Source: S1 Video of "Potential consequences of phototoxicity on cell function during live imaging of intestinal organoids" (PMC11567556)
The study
The authors expose mouse small intestinal organoids (enteroids) to a low or a high dose of confocal laser light and examine gene expression and several epithelial functions.

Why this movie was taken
It belongs to the test of Paneth cell granule secretion. Paneth cells are secretory cells with cytoplasmic granules about 1 µm across. Enteroids from C57BL/6 mice are shown as fluorescence overlaid on DIC: Zinpyr-1 (green) stains Paneth cell granules and CellMask (red) stains cell membranes; granules can also be seen in DIC. Left panel, "Low": intermittent scan, 0.26 µs pixel dwell, 71 J/cm2. Right panel, "High": continuous scan, 3.8 µs pixel dwell, 1063 J/cm2. Both use 488 and 647 nm lasers, and the imaging light is itself the treatment. Carbamylcholine (CCh, 10 µM), a cholinergic ligand used to stimulate granule secretion, is added to the medium at 10 s. The clock in each panel (h:mm:ss) runs from 0 to about 10 min. Scale bar 10 µm.

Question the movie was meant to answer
How do Paneth cells and their granules behave after CCh under each light dose, and does the dose make any difference?

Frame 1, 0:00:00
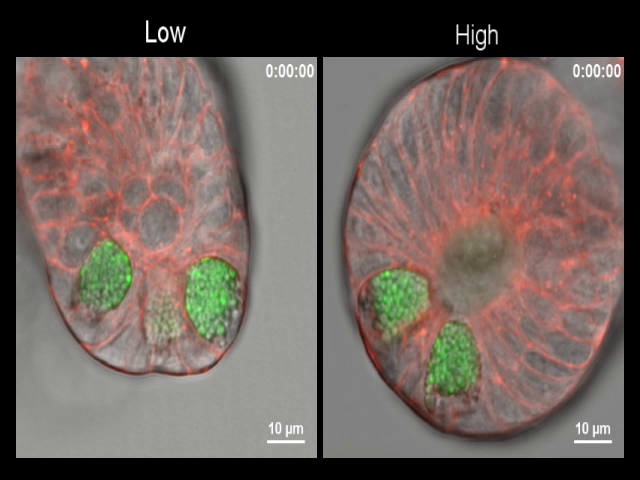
Each panel shows an enteroid epithelium, with its basal side facing the medium and its apical side facing an internal lumen. Low is cut through a crypt-like end, while High is a nearly complete oval of tall cells around one lumen. CellMask outlines tall columnar cells, probably stem and progenitor cells, with granule-filled Paneth cells wedged among them. Paneth granules are known to carry antimicrobial proteins such as lysozyme and α-defensins along with zinc, which Zinpyr-1 senses. CCh will reach the basal side and, from other work, should act through muscarinic receptors to raise cytosolic calcium, driving granules to fuse with the apical membrane and empty into the lumen. In comparable enteroids, 10 µM CCh released apical granules first and most granules within 10 min [PMC6389922]. The experiment asks whether the imaging light alters that response.

Before CCh, the Paneth cells are fully stocked in both enteroids. Two cells in each are packed with round, Zinpyr-1-positive granules, leaving little visible cytoplasm on the apical side. A third, in Low, has granules in DIC but little Zinpyr-1; it may hold less accessible zinc or lie partly out of focus. Some granules toward the basal ends are also weakly labelled, so DIC is the safer guide to granule number. In High, the granule masses point toward a lumen holding cloudy material, perhaps earlier secretion and shed cells. In Low, the lumen is not clearly in this plane, so discharged contents may be harder to see there.

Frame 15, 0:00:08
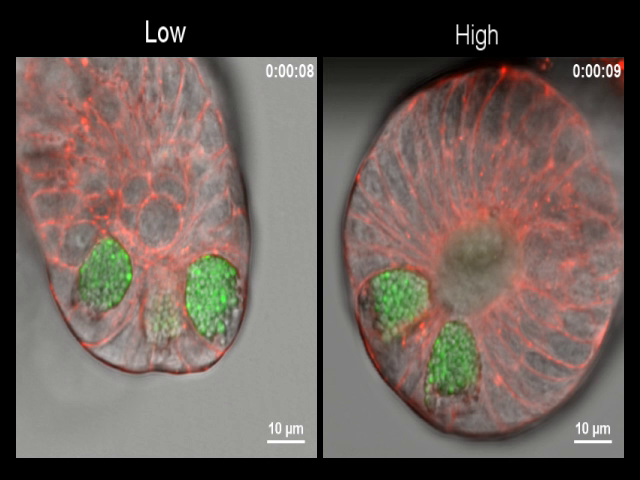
The Paneth cells hold their granules through this baseline: in both enteroids the Zinpyr-1-positive masses keep their size, packing and position, with no granule visibly lost and no new material in the High lumen. That fits regulated secretion, in which mature granules are stored until a signal, probably a rise in cytosolic calcium, triggers fusion. Yet Zinpyr-1 in both High masses has already faded by about a tenth in eight seconds, while Low holds within about 2%. With no stimulus and no granules lost, this is most likely bleaching by the heavier light, so later Zinpyr-1 loss in High can't be read as secretion. So far neither light dose has provoked visible discharge, but only a few seconds of exposure have accumulated, so this says little about later light damage.

In High, the far end of the epithelium shifts inward by a micrometre or two in the last frame while the Paneth cells stay in place. The shadow over that end, so close to the 10 s mark, suggests a disturbance from adding CCh, captured partway through a scan, rather than contraction of the epithelium. This is therefore not evidence of a cholinergic response, and the granules remain a usable pre-stimulation reference.

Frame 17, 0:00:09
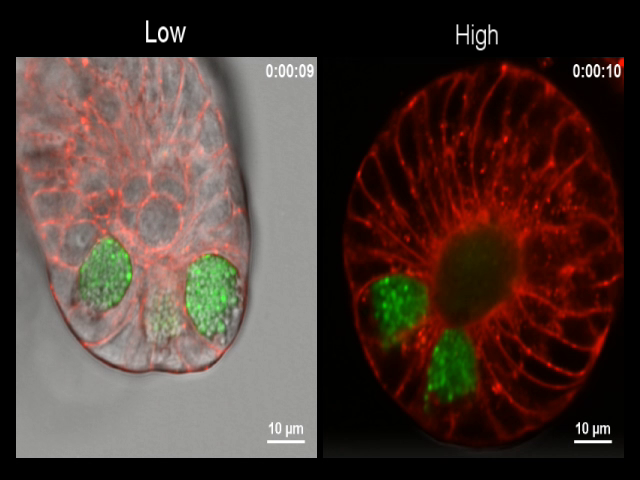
The Paneth cells in both enteroids still hold their granules as CCh goes in. In High, the two Zinpyr-1-positive masses keep their size and granular texture, with their apical ends against the lumen. DIC drops out there because the transmitted light is briefly blocked, probably by whoever is adding the drug, so the apparent loss of cell bodies, unlabelled basal granules and luminal cloud is not biological.

The Paneth cells and their neighbours in High have now moved together by about 1.5 µm, in the same direction as the far end did earlier. This supports mechanical displacement of the whole enteroid rather than contraction.

With DIC gone, the High lumen shows only a faint, diffuse signal, much weaker than the granules. It could be residual zinc from earlier secretion or autofluorescent debris, and it gives a baseline for judging later discharge. Low is unchanged and, at 9 s, still unstimulated.

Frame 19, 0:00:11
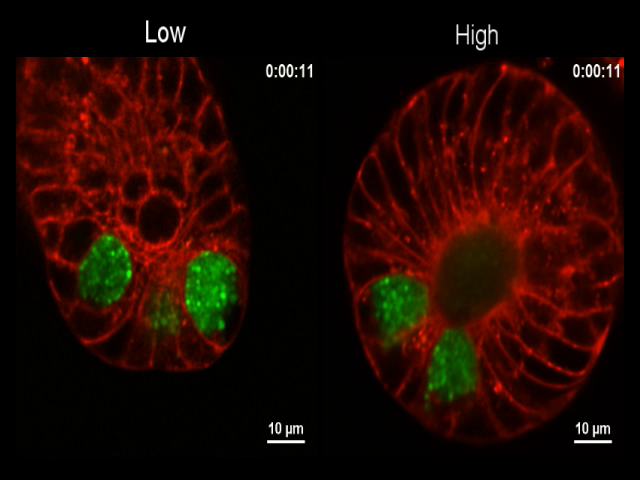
The Paneth cells in both enteroids remain stocked about a second after CCh addition, with no visible discharge. The drug probably still has to mix, diffuse through any surrounding matrix and reach basal receptors before calcium can rise and granules fuse. In High, the two granule masses and the faint luminal signal are unchanged.

Low has now lost its DIC as High did, consistent with the same blocking of transmitted light during drug addition. Its enteroid moves by less than a micrometre, again probably from handling. Without DIC, the fullest Paneth cell appears to have an empty pocket toward its basal and outer side, but granules with little Zinpyr-1 signal already filled part of that area at 9 s, so this is not secretion. The weakly labelled third cell keeps its dim granular signal. Focus could explain such a difference as easily as granule maturity, zinc content or dye access, so Zinpyr-1 in a single plane can undercount the stored granules.

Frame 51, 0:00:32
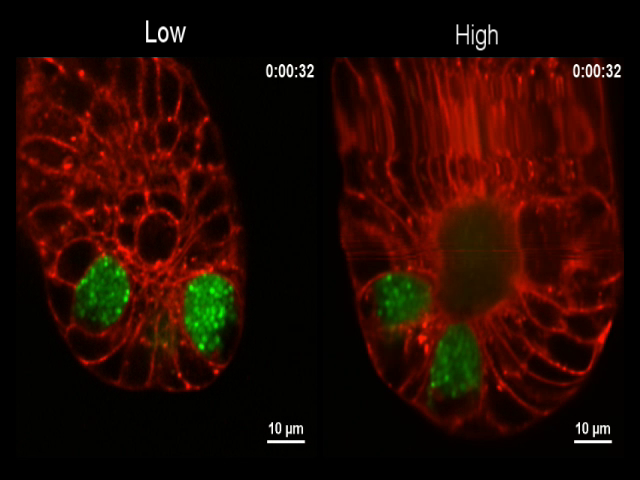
The Paneth cells in both enteroids still hold their granules about 22 s after CCh, with no convincing discharge. The Zinpyr-1 masses shrank and dimmed within seconds of the addition, but other cells changed at the same time. In High the lumen narrowed to a faint patch and a large, rounded cell profile appeared, and in Low the weakly labelled third Paneth cell nearly vanished. This means the optical plane had moved to a different depth. By 32 s the masses are back near their earlier size and the High lumen has reopened, whereas secreted granules could not be restored this quickly.

The stretched cells at the far end of High probably reflect sideways movement of the enteroid during a slow scan, since their outlines run into parallel streaks along one direction while the Paneth cells keep their shape. It is not epithelial deformation. Low has shifted about 5 µm with its cell arrangement intact.

The High lumen keeps its faint signal, without a visible Zinpyr-1 burst. Calcium signalling may already have begun, but neither dye reports it, so any dose effect on secretion remains untested.

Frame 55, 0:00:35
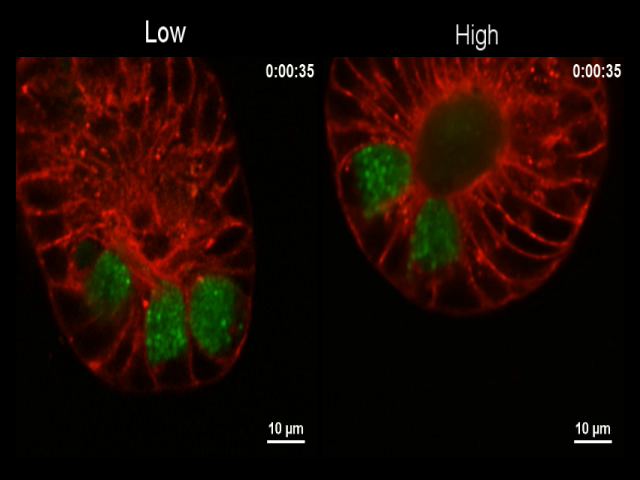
The Paneth cells remain stocked about 25 s after CCh, with no identifiable discharge in either enteroid. In Low, the third Paneth cell now shows a dense, Zinpyr-1-positive granule mass nearly as bright as its neighbours. Since neighbouring cell outlines also changed, a new optical plane has revealed existing granules, rather than the cell making or loading them within three seconds. The cell was probably mostly out of focus before, not poor in zinc or dye. The apical membranes now converge on a narrow seam, probably a nearly closed lumen, making this plane better for watching secretion. The dim round body beside another Paneth cell has no clear identity.

In High, the whole enteroid has moved almost 30 µm and its stretched cells regain normal outlines, which confirms that repositioning during the scan, not a change in the epithelium, distorted them. Both granule masses still abut the lumen, whose faint signal stays diffuse, so no dose difference in secretion is evident yet.

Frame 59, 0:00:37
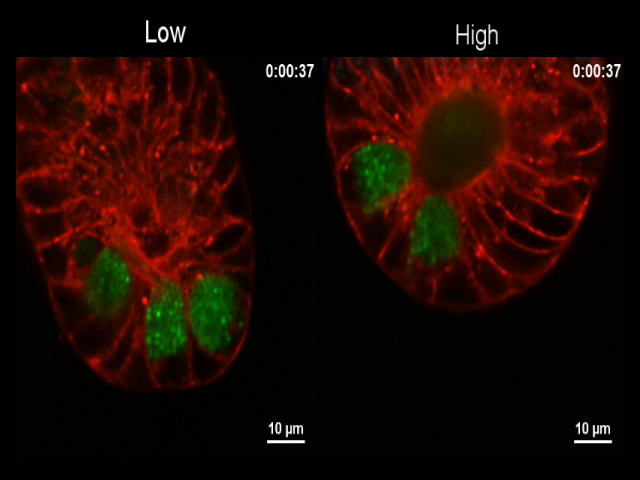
The Paneth cells in both enteroids still hold their granules about 27 s after CCh. The Zinpyr-1 masses keep their size and packing, and those in High still reach the lumen without a gap opening at their apical ends. A granule that fused and emptied should leave a dark pocket or send Zinpyr-1-positive material into the lumen, but neither appears, and the High lumen keeps its faint, even signal. CCh may not yet have reached its receptors at an effective concentration, or calcium may be rising without enough fusion to see. Neither light dose has visibly triggered or blocked secretion.

Both epithelia shift about 1 µm with their cell arrangement intact, which fits settling after repositioning rather than contraction. DIC is just starting to return at the edge of High, so unlabelled granules should soon be visible again. These planes, rather than those before CCh, are now the fairer reference for later granule loss.

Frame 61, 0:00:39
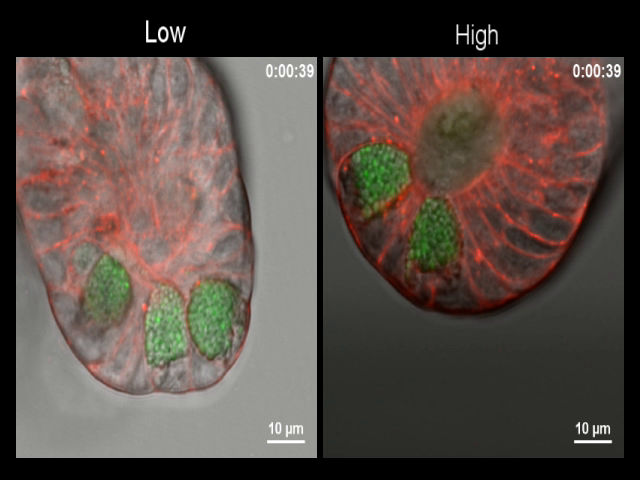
The Paneth cells in both enteroids are still fully stocked about 29 s after CCh. With transmitted light restored, DIC confirms this independently of Zinpyr-1: granules pack each mass up to its apical end, with no emptied pockets. The reappearing granules and cell bodies were there all along, only unseen without DIC.

In Low, the middle Paneth cell has apical granules that are clear in DIC but weakly labelled. A dim apical end therefore does not mean discharge; those granules may hold less accessible zinc or lie slightly out of focus. Sparse, poorly labelled granules also remain on the basal and outer sides of some cells in both enteroids. The dim round body in Low has a fine internal texture, so it may be the edge of another secretory cell.

The cloudy material in the High lumen resembles what was there before CCh, so it is not evidence of new secretion. Neither epithelium shows obvious swelling or blebbing, and no dose difference is visible yet.

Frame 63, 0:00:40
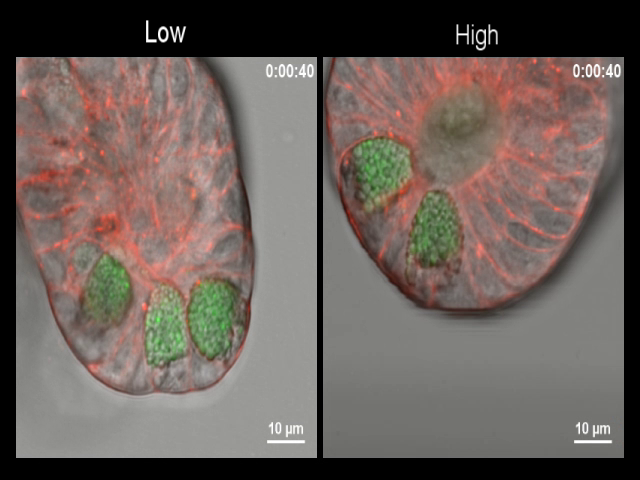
The Paneth cells in both enteroids keep their granules about 30 s after CCh, and neither shows visible discharge. Low is essentially unchanged, so any calcium rise there has not yet produced fusion that can be seen. In High, transmitted light had only partly recovered at 39 s. It is now nearly full, and DIC shows granules still packed to the apical end of both Paneth cells. Their slightly paler look comes from the brighter DIC overlay, not zinc loss. The clearer view also shows sparse, weakly labelled granules or vesicles beside and basal to the lower cell's main mass, which were already there in the darker frame.

The High epithelium shifts by just over 1 µm, carrying Paneth cells, neighbours and lumen together. Its crypt base looks flattened, with streaks in the medium just outside, which fits movement during the slow scan rather than contraction or basal swelling. The luminal cloud travels with the tissue without gaining obvious Zinpyr-1-positive material, so no dose effect on secretion is evident.

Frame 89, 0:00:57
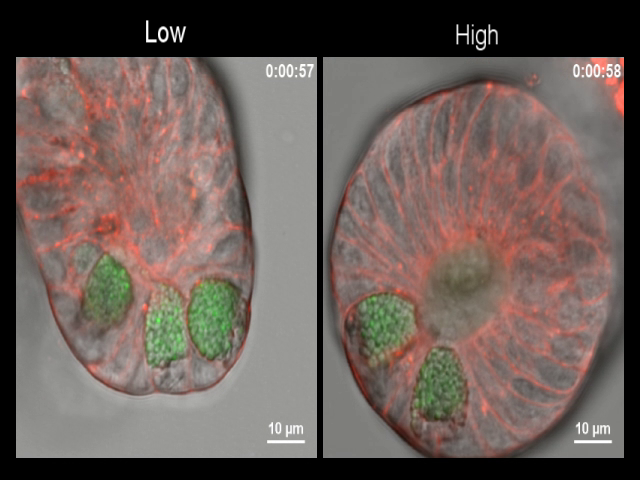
The Paneth cells in both enteroids still hold their granules about 47 s after CCh, with no lasting discharge. In Low, the middle cell's apical granules lost Zinpyr-1 signal and its neighbour's mass brightened and widened, but both reversed within seconds as surrounding cell outlines changed too. A slight focus drift explains this, since emptied granules could not refill so fast. In High, both masses stay packed against the lumen, without apical gaps or added Zinpyr-1-positive material in the luminal cloud. Calcium may be rising unseen, but visible fusion has yet to follow at either dose.

The High enteroid was displaced about 33 µm as a unit, so the lower mass's brief shortening during the move was scan distortion, not secretion. CellMask-bright material outside the epithelium, perhaps dead cells or debris, is back in view; the same material lay at that edge within seconds of CCh addition, so it was not produced by the light delivered since then.

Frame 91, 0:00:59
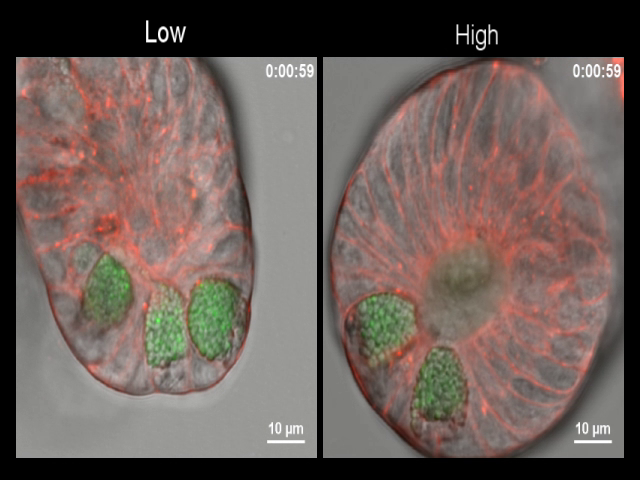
The Paneth cells in both enteroids remain stocked about 49 s after CCh. Each Low granule mass keeps its outline and granular texture, including the middle cell's weakly labelled apical end. Both High masses still reach the lumen without an emptied pocket, and the luminal cloud gains no Zinpyr-1-positive material. Any calcium response has therefore not yet led to visible fusion at either dose.

In High, the epithelium opposite the Paneth cells appears about 5 µm taller, its columnar cells drawn out while the lumen and Paneth cells stay in place. Debris outside the basal surface shifts the same way, which tissue growth or lumen swelling would not readily explain, and the lumen has not widened. The enteroid was probably moving while that part was scanned, so the apparent lengthening is neither a cholinergic response nor evidence of light damage.

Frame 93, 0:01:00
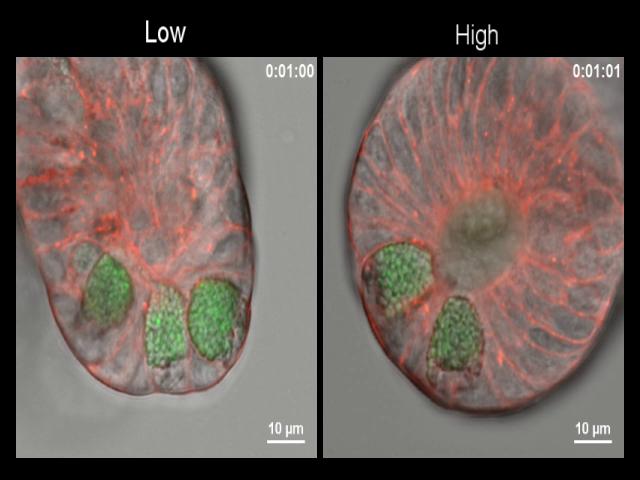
The Paneth cells in both enteroids still keep their granules about 50 s after CCh. Low is essentially unchanged. In High, both Zinpyr-1-positive masses keep their length, width and granular texture, and the luminal cloud gains no labelled material. Any calcium rise has therefore not yet produced visible fusion at either dose.

The lower High mass narrows toward the lumen, with a small pale zone at its tip, perhaps apical cytoplasm or an inlet of the lumen. The same zone was there at 59 s, so it isn't a freshly emptied pocket, but discharge would be expected around there.

The High enteroid moves about 11 µm with Paneth cells, neighbours and lumen in the same arrangement, as repositioning would do. This brings the basal side of the lower Paneth cell fully into view: weakly labelled granules or vesicles lie below the main mass, and the surrounding basal outline is smooth, without blebs, so no overt light damage shows there. The epithelium that looked stretched is now partly cropped, so its recovery can't be checked.

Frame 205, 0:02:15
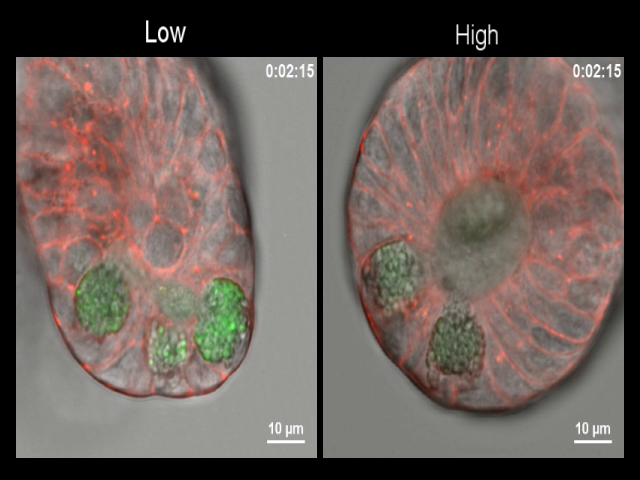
The Paneth cells have now begun to discharge in both enteroids, starting about a minute after CCh. In Low, the middle cell empties from its apical end. Its granule mass roughly halves, from about 18 to 10 µm long, while a smooth, faintly Zinpyr-1-positive pool grows in its place and spreads along the seam to the left cell's blunted apex. This confirms the seam as a lumen. Granules probably fuse in succession from the apical membrane inward, with their zinc-rich contents diluted by secreted fluid. The right cell remains well stocked; its changed outline, notched on the side facing the pool, may partly reflect late focus drift.

In High, both cells also lose granules from the apex. The upper cell's mass draws back about 5 µm from the lumen, shrinking by roughly a quarter and leaving a smooth pocket, and the apical tip of the lower cell's mass becomes a paler, finely granular zone opening toward the lumen. That zone is probably an emptied apical pocket holding incompletely dispersed granule contents. The lumen widens slightly. Zinpyr-1 also fades throughout both masses, including granules still sharp in DIC, as it did before CCh; bleaching explains that part.

Release therefore starts at about the same time at both doses. It goes further in Low's middle cell, but so few cells can't establish a dose effect.

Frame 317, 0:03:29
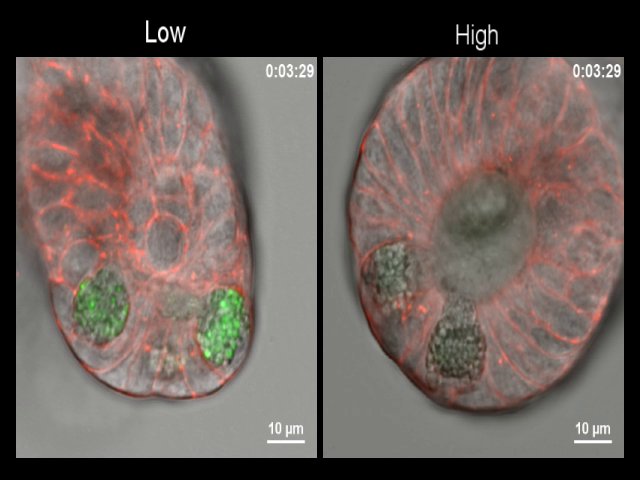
In Low, the middle Paneth cell loses most of its remaining visible granules, fading from a compact, Zinpyr-1-bright cluster to a few dim granules, fastest before about 2:50. Continued exocytosis is plausible, but surrounding cell outlines change over the same period and borders of slender cells now cross its place, so the optical plane has probably drifted toward its edge. The luminal pool dims without a new burst, perhaps as zinc is diluted or spreads out of plane. The left and right cells stay well stocked, though more granules in the left one now look weakly labelled and the right one's bright mass is narrower on its luminal side. Secretion is uneven between neighbouring cells.

In High, both cells go on emptying from the apex, mostly before about 3:00. The upper mass retreats another 2 µm and now looks little more than half its size at 1:00. The lower cell's compact granules draw back about 2 µm more behind a sharper front, and the pale, finely granular zone between them and the lumen deepens. Tissue borders near both cells drift only moderately, so focus alone is unlikely to account for this, though it may exaggerate it. Zinpyr-1 is almost gone from all granules, the luminal signal fades too, and DIC still resolves the unreleased granules, which fits bleaching by the roughly 15-fold higher dose. DIC therefore carries the comparison, and it shows real though partial discharge at high dose.

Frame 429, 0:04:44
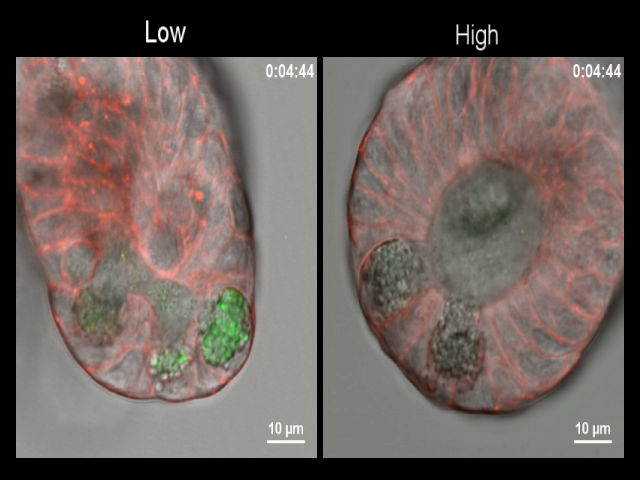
In Low, secretion proves uneven but incomplete. A jump to a new optical plane, marked by simultaneous changes in many cell outlines, brings back a cluster of Zinpyr-1-bright granules about 10 µm wide and 6 µm deep at the middle Paneth cell's basal end, too fast for restocking. The cell has thus kept about a third of its granules. The left cell now has only dim granules at its base, with smooth, faintly labelled material above them. It has probably discharged substantially, but since this appears with the plane change, its timing and extent are uncertain. The lumen joins all three cells and dips into the middle cell's emptied apex. It holds diluted contents and fine, ring-like specks, probably incompletely dispersed granule material, which begin to drift along the lumen toward the left cell. The right cell stays well stocked.

In High, another plane change reveals a somewhat larger upper granule mass, so focus drift had exaggerated that cell's loss, as it had for Low's middle cell. A smooth pocket with one round body still separates the mass from the lumen. The lower cell keeps a compact granule mass with a sharp, dark apical front, and a pale plug of granular material fills its neck to the lumen. These granules also lack Zinpyr-1 signal, fitting bleaching throughout the illuminated depth. Both doses therefore leave cells partly emptied, Low's middle cell most.

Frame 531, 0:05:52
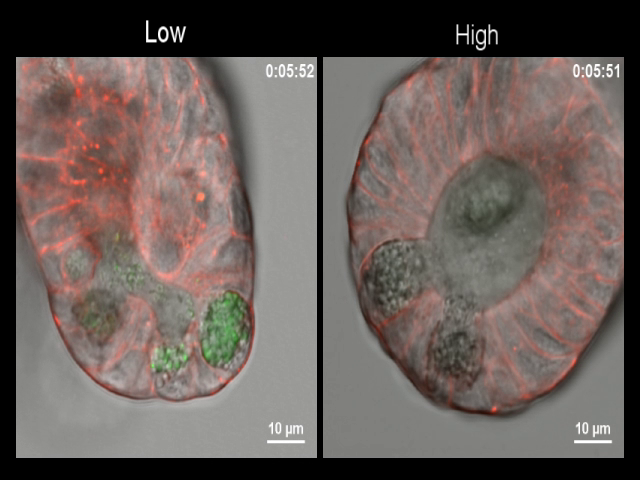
In Low, the luminal contents are flowing, while little further discharge is visible. The cluster of weakly Zinpyr-1-positive specks above the middle Paneth cell travels about 10 µm further along the lumen toward the left cell, mostly before 5:20, then slows. The surrounding cells stay put, so this is not displacement of the enteroid. Secreted fluid probably carries the specks, which stay discrete, supporting granule material that has been released but not dissolved. The middle cell's pocket is left smooth, then a few specks reappear along its edge, perhaps a small new release or drifting material. Its basal cluster stays about 10 µm across, so that cell has paused with granules in reserve. The left cell's remnants dim further, while the right cell stays stocked.

In High, both Paneth cells have paused too: the upper mass stays behind its smooth pocket, and the lower cell's compact mass stays behind its granular plug. Faint dark beads show at the plug's luminal end, perhaps undissolved granule cores, but they do not flow away as in Low. The lumen grows by 1–2 µm, perhaps from fluid secretion or focus drift. A thin-walled bulge now lifts from the basal surface beside the crypt base, probably a bleb, which would be an early sign of light damage; Low's basal border stays smooth.

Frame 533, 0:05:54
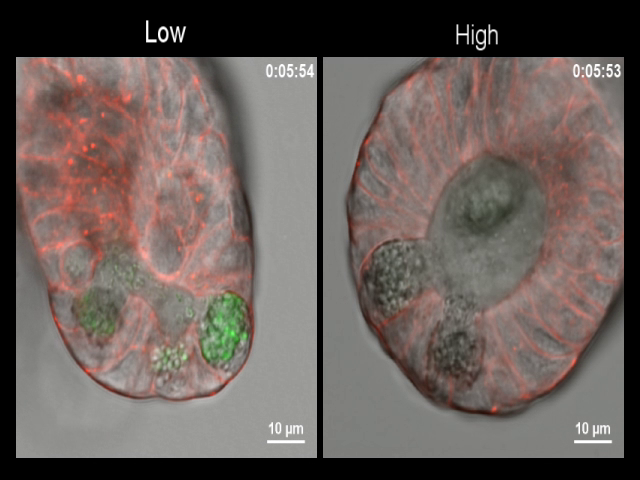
In Low, a new optical plane shows that the Paneth cells hold more than the last view suggested; no new discharge is evident. Cell outlines change throughout the epithelium within about two seconds while its outer border stays put, so this is a focus step, not cell movement. The left cell now contains a rounded mass about 12 µm across with dim Zinpyr-1 signal, so the further fading I reported in its remnants was at least partly focus drift. The middle cell's basal cluster loses Zinpyr-1 brightness, yet DIC resolves its individual granules clearly, so they have not been secreted. The right cell remains densely stocked.

The luminal specks keep their place between the left and middle cells, consistent with the slowed flow. The small round body beside the left cell now has a sharper CellMask outline around faintly granular contents, supporting a cell, perhaps a secretory one cut near its edge.

High is essentially unchanged: both Paneth cells keep the granules left to them in DIC, behind their emptied apical zones, with no new luminal release.

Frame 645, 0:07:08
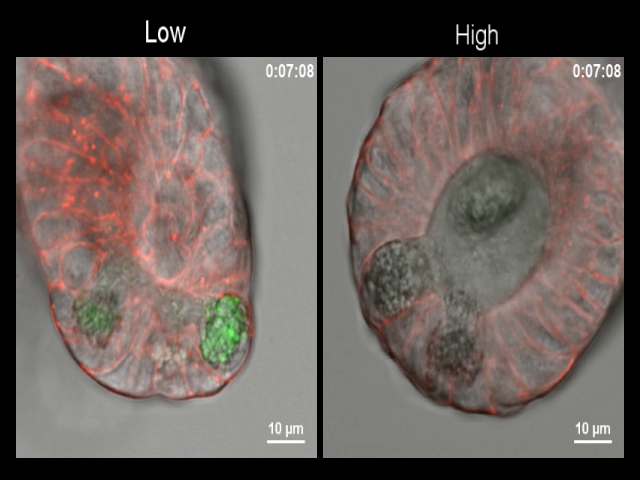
Neither enteroid shows clear new Paneth cell discharge in this interval. In Low, neighbouring outlines all change together by 6:07, then drift partway back. The luminal pool nearly disappears and returns with them, so this is a change of optical plane rather than the lumen closing and refilling. The left cell's mass first looks larger and brighter, then dims and gains a smoother apical zone. A little release is possible there, but the returning outlines explain it as well. The middle cell's basal granules remain in DIC with almost no Zinpyr-1 signal, while the right cell stays densely stocked. Reserves therefore persist about seven minutes after CCh.

The round body beside the left cell now has smooth contents around a pale centre, which weakens my suggestion that it is secretory.

In High, both Paneth cells keep their remaining granules in DIC. The upper cell's smooth apical pocket is now distinct from its granules. Dark, granule-like beads at the lower cell's mouth creep 1 µm or so into the lumen, as if its plug of released material were slowly extruding without dispersing. The bulge on the basal surface grows to about 9 µm wide and 2–3 µm high, and the basal layer begins to separate at a second site. Such blebs were absent early on and Low has none, so the high dose is probably stressing the epithelium.

